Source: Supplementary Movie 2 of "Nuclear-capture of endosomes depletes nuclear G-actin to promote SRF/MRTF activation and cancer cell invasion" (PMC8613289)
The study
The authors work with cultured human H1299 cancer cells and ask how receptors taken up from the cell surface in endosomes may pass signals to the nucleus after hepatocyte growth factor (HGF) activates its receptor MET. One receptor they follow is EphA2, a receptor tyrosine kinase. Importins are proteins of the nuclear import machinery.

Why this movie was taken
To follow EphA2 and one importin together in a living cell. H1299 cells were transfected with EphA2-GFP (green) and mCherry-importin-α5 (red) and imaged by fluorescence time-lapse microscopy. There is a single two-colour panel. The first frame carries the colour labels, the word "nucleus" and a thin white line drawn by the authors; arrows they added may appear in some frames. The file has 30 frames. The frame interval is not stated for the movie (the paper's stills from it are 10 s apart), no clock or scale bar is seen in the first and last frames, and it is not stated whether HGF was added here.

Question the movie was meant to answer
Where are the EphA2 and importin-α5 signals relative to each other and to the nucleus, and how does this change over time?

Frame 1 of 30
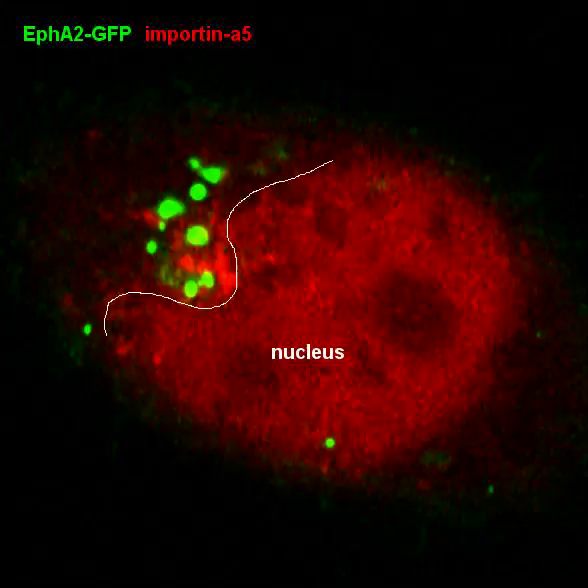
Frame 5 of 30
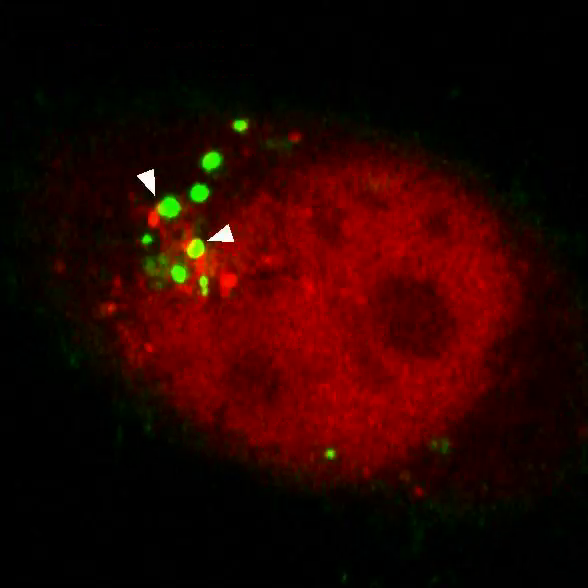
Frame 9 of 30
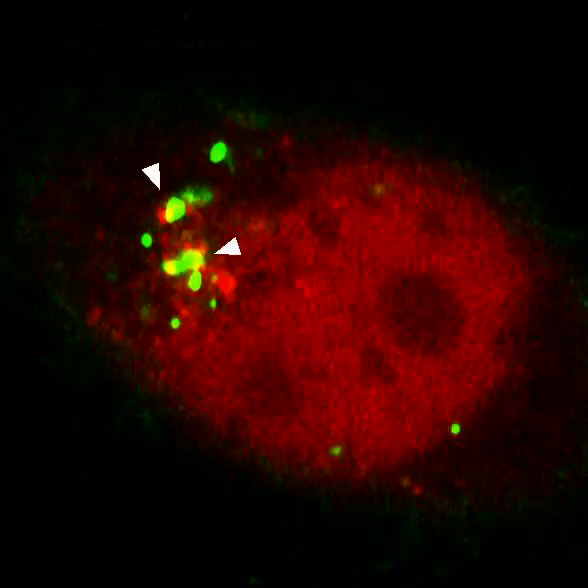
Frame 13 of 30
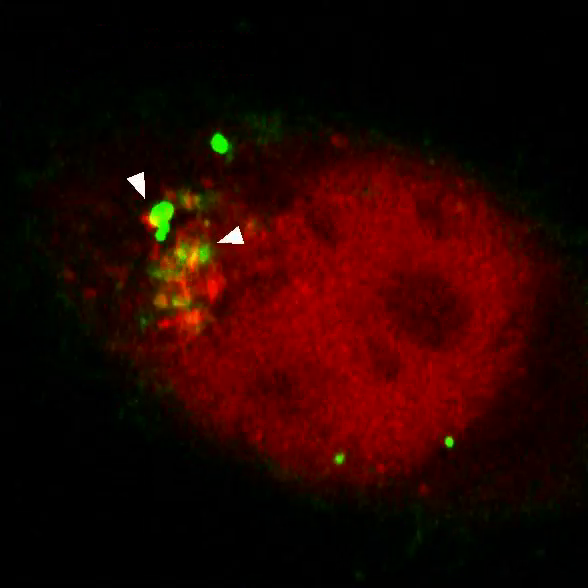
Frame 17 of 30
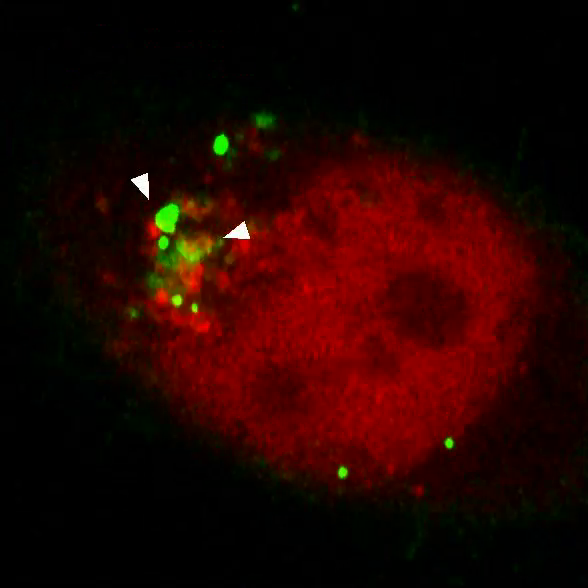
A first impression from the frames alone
The nucleus seems to rotate in the plane as well as slide away from the EphA2 cluster. Seen: the nucleolus moves mainly upward in the frame, while the importin-poor region on the opposite lower side moves right and slightly down. The small dark spots along the top shift upward or toward the pocket. These opposed displacements do not fit a pure slide. By eye, the line joining the two large dark regions turns by roughly 10-20 degrees and shortens slightly. The small EphA2 vesicle on the lower margin moves the same way as the nearby nucleus up to about frame 25. Established: dynein and microtubules can rotate nuclei in cultured cells. Inference: rotation of the envelope past a stationary centrosomal cluster would widen the pocket and shear importin-α5 patches along it. Some apparent vesicle movement along the nucleus would then be nuclear movement. A focal drift or tilt is a real alternative, because the dark regions also change in sharpness.

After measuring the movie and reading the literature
One nucleus turns beside the EphA2 vesicle cluster
In the one cell of this movie, the interior of the nucleus turns by about 14 degrees in the image plane while drifting slightly, and the neighbouring cluster of EphA2 vesicles stays roughly where it is.

What could not be shown comes first. The movie has one cell, one plane and no envelope marker. Nothing here tests what drives the nucleus, and the nuclear outline does not follow the full turn of its contents. The one other measurable nucleus, in movie 1, shows no comparable turn (0 of 1; a weak negative), and movies 3-6 cannot test it.

What is seen, in 1 of 1 cell, is that the nuclear interior turns. Aligning its importin-poor landmarks over time gives a counter-clockwise turn of about 14 degrees with a small drift. A slide alone ends at a correlation of 0.65, a slide with rotation-free stretch at 0.71, and a rigid turn at 0.90; a free affine fit still returns 13.7 degrees with at most 6% stretch. The upper half, the lower half and a mask without the two large holes give 13-16 degrees, and known synthetic turns were recovered. Four dark spots move in different directions, which no slide can do. The turn comes as a burst at frames 6-11, a pause, and a slower phase.

Details of the first reading are weaker. The line joining the two dark regions turns about 16 degrees but does not shorten. The lower-margin vesicle goes down instead of up, moves half as far right as predicted, and returns.

Does the nucleus pass a stationary cluster? The green centroid moves about 9 pixels, where turning with the nucleus would carry it about 35. Importin patches follow the predicted downward path to frame 26, but drift the wrong way sideways and have mostly returned by frame 30. Shear of these patches by the envelope is therefore not established. The cell edge looks fixed, but my fit of it is undecided: it scores the nuclear transform and no movement equally. Dynein is one established way to turn a nucleus and actomyosin another; neither is tested.

The passages of the paper found by word search do not mention it. Fig 3g redraws the nuclear edge in each still without comment. By eye its 0-30 s stills match frames near 1, 10, 20 and 30, hinting at about 1 s per frame; this is inference. Rotating nuclei are already known, for example in Caco-2 cells. The useful remainder is modest: vesicle contacts in this movie should be measured in the frame of the nucleus.

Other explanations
(1) Pure slide: rejected, r 0.646 vs 0.901, and four spots moving in different directions. (2) z-tilt or focal drift as the sole cause: rotation-free stretch reaches only 0.713 and affine still gives 13.7 deg; nucleolus area has no trend. About 6%; a small added tilt or deformation (up to 6% stretch) is possible. A single plane cannot exclude out-of-plane turning. (3) Whole-cell or stage rotation: about 6%. The cell outline and lower retraction fibres look fixed by eye, but the margin fit is undecided: best +4.1 deg (r 0.508), second optimum -8 deg (0.449), which is in the same sense as the nucleus, zero 0.392, and the full nuclear transform 0.390, a tie with zero. (4) Interior turning inside a still or less-turning envelope: about 30% as a version of the main reading, and the outline result favours keeping it open. (5) Registration artefact from text, arrows or compression: rejected by masking, reference frames without text and synthetic controls.

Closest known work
PMC6237597 (opened, passages around 'rotat') is the nearest paper opened: it reports rotational motion of the nucleus in Caco-2 cells, attributed to actomyosin. Same: a nucleus turning in a human cancer line. Different: epithelial differentiation, no endosome cluster, no importin. Left as new: only the measured turn in one H1299 cell next to an EphA2 cluster, and the caution that contacts in this movie should be read in the nuclear frame. Abstract only: PMC2850381 (RanBP2-BICD2-dynein at nuclear pores, nucleus and centrosome positioning in G2; a candidate mechanism), PMC4263375 (nuclear rotation in mouse meiotic prophase), PMC4930482 (relatively immobile perinuclear endosome cloud). From memory only, not found by the searches and so a lead: Levy and Holzbaur 2008, dynein-driven nuclear rotation in fibroblasts.

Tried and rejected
Centroid tracking of the three upper spots ran out of the nucleus; the box-minimum search then worked for the top-left spot but hit box borders for the top-right and mostly for the middle one. Outline matching and cell-margin registration: inconclusive, with parts against. Shortening of the line and the lower vesicle following the nucleus: not supported. Literature: 10 searches, mostly unrelated papers, so absence in print is not claimed.

